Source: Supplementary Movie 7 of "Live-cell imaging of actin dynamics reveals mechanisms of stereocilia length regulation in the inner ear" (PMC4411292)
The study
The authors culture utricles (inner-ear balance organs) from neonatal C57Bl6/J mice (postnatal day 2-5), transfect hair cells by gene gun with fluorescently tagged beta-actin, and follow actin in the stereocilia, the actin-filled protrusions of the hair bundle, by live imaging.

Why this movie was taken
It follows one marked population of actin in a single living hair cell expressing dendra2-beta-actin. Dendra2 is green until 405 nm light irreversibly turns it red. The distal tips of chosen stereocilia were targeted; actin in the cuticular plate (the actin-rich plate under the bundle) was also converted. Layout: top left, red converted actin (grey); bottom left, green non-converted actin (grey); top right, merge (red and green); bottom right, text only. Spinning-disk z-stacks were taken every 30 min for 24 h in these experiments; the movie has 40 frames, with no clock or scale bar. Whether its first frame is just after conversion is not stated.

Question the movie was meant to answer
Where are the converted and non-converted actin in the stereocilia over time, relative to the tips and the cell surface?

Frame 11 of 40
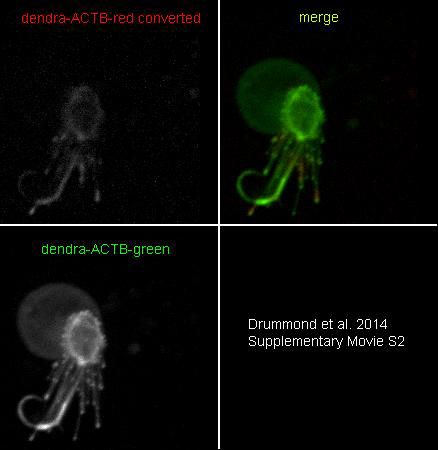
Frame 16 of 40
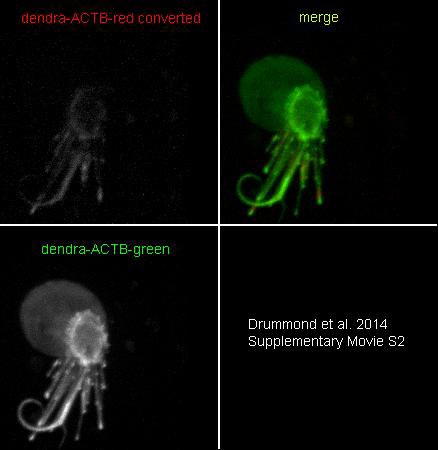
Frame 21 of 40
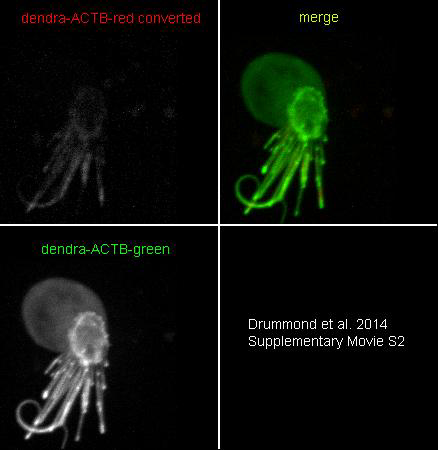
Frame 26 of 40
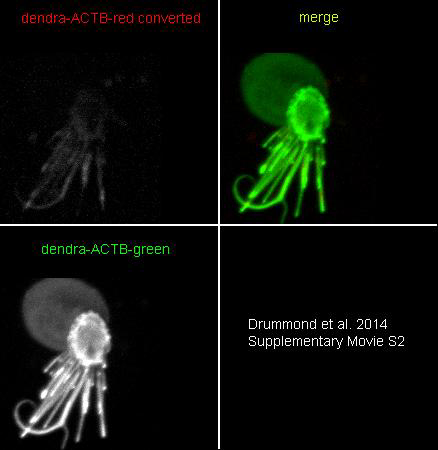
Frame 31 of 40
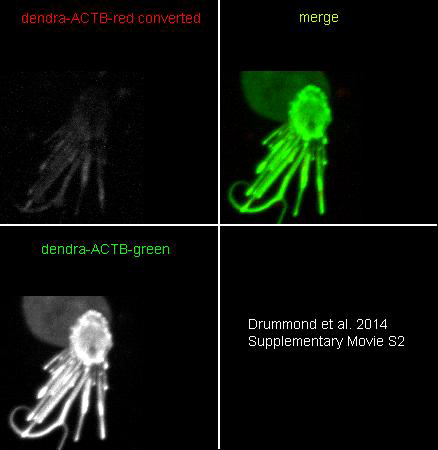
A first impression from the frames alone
Non-converted actin fills shafts alongside a marked core that neither moves nor clears. Seen: shafts that are faint in early frames become strongly labelled along much of their length, yet the distal band and rod-like mark hold position and remain detectable in the converted channel. Inference: new actin may be added around the existing core, be exchanged into it slowly, or accumulate unpolymerised in the shaft. Other work reports newly expressed actin around an older core in hair cells. This would be a route of core thickening separate from tip growth, and would make whole-shaft brightness a poor readout of core turnover. Steps near frames 11 and 24 look like imaging changes, and late saturation exaggerates apparent width.

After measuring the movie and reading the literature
New actin fills shafts; marked actin stays put
In one mouse balance-organ hair cell followed for about 20 hours, unmarked actin built up several-fold along stereocilia while two marked bands of older actin kept their place, but the movie cannot show whether the new actin lies around the old core, inside it, or free beside it.

What would decide this finding, FRAP, resolved cross-sections and bleaching-corrected raw red, cannot be run on this file. What follows is one cell.

Stereocilia were long debated as treadmills or stable rods. This movie follows marked (red) and unmarked (green) actin in the utricular hair cell of Fig. 5b, from just after conversion for about 20 h (timing inferred).

The main observation is there. Two of three converted marks keep their place: tip 2 stays at y196-197 for 32 frames while green growth carries its tip from y199 to 219, and tip 1 stays 84.5-88.7 px from the plate, though a curled process crosses it later. The third, the rod, spreads from y161-172 to about y150-187, so it is not a fixed outline. Over frames 4-31, corrected for display steps at frames 11 and 24, green rises about ninefold in the lower tip-2 shaft, 4.5-fold at its band, 1.75-fold in the plate, and 4.3-fold across the pooled left bundle. The rise is clear between the steps and before heavy saturation.

'Nor clears' is not established. Raw band red is flat, but red also appears in flanks, in the new tip and in the unmarked bundle; bleed-through is capped near 5-6% of green, so some is probably recycled converted actin, as the legend suggests. Band contrast falls by about half; true loss is anywhere from about 10% to 60%.

Whether new actin wraps the core is untested. Apparent widening is reproduced by black-level clipping and seen in an unmarked shaft. A neighbour grows across the marked stereocilium in projection. Shaft signal rises over fourfold relative to soma, which argues against free actin in step with expression, but the paper's non-polymerising mutants also label shafts.

Other movies have no converted channel. In Movie 1, only 6 of 26 measurable tiles rise more than 1.5-fold relative to the plate, 16 are flat and 4 fall, so strong filling is a minority behaviour. This cell, with its curled process, may be damaged or still differentiating (inference; Fig. 3).

The paper plots the fixed bands and shows the filled shafts without discussing them in this cell; it mentions possible peripheral actin for a marginal rise elsewhere, while concluding that new F-actin is added only at tips. A 2025 study resolved tip-first, then ring-like addition around a stable core in inner hair cells. The reading is known in kind. What remains is a landmark showing, in one vestibular cell, that whole-shaft brightness does not measure turnover at the band.

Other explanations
1) Unpolymerised actin around the core. For: non-polymerising G13R/G63D actin and EGFP alone label shafts (Fig. 4). Against: shaft/soma ratio rises over fourfold. Untested without FRAP; about 0.2. 2) Slow exchange into the core. For: band contrast may fall by about half. Against: raw band red flat, and bleaching or red in the flanks could explain the fall. About 0.2. 3) Neighbour overlap or fused bundle in projection. For: advancing edge and double end, widening rod mark. Against: brightening also below the edge and at the band before the edge arrives. Contributes; main cause about 0.15. 4) Display scaling and saturation: exaggerates late frames and width but cannot make the frames 11-23 rise; under 0.05. 5) A differentiating or damaged bundle, the paper's 'fully labelled' or 'bent/fused' classes: a possible context for any of these, not separable here.

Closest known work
Nearest: PMC12215623 (opened; preprint PMC11643313 seen in search only): in mouse inner hair cells EGFP-actin goes first to tips, then along shafts as a ring around a stable core (Airyscan, expansion, lattice SIM). Same: tip first, shaft later, core retained. Differs: cochlear, radially resolved, core shown by exclusion of new actin and not by a converted mark. Left as new: only that one vestibular cell shows shaft filling beside fixed converted bands, with the radial position unknown. PMC4411292 (source, opened): same cell, fixed bands plotted, filling shown but not analysed. PMC10259482 (opened): new actin enters cores at noise-induced gaps, not along whole lengths. PMC4523390 (companion): not in the open collection, unread.

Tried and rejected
Green widening as thickening: rejected, black-level clipping and an unmarked shaft give the same change. Falling soma signal: rejected, fixed box drifted off. Flat raw red as proof of no loss: rejected, flank red rises with it. Rod as a third fixed mark: rejected, its red extent spreads. Fixed-position distal flank: replaced by a band-relative window. First report's '29 tiles' in Movie 1: corrected to 26 measurable. Absolute micrometres: not used.

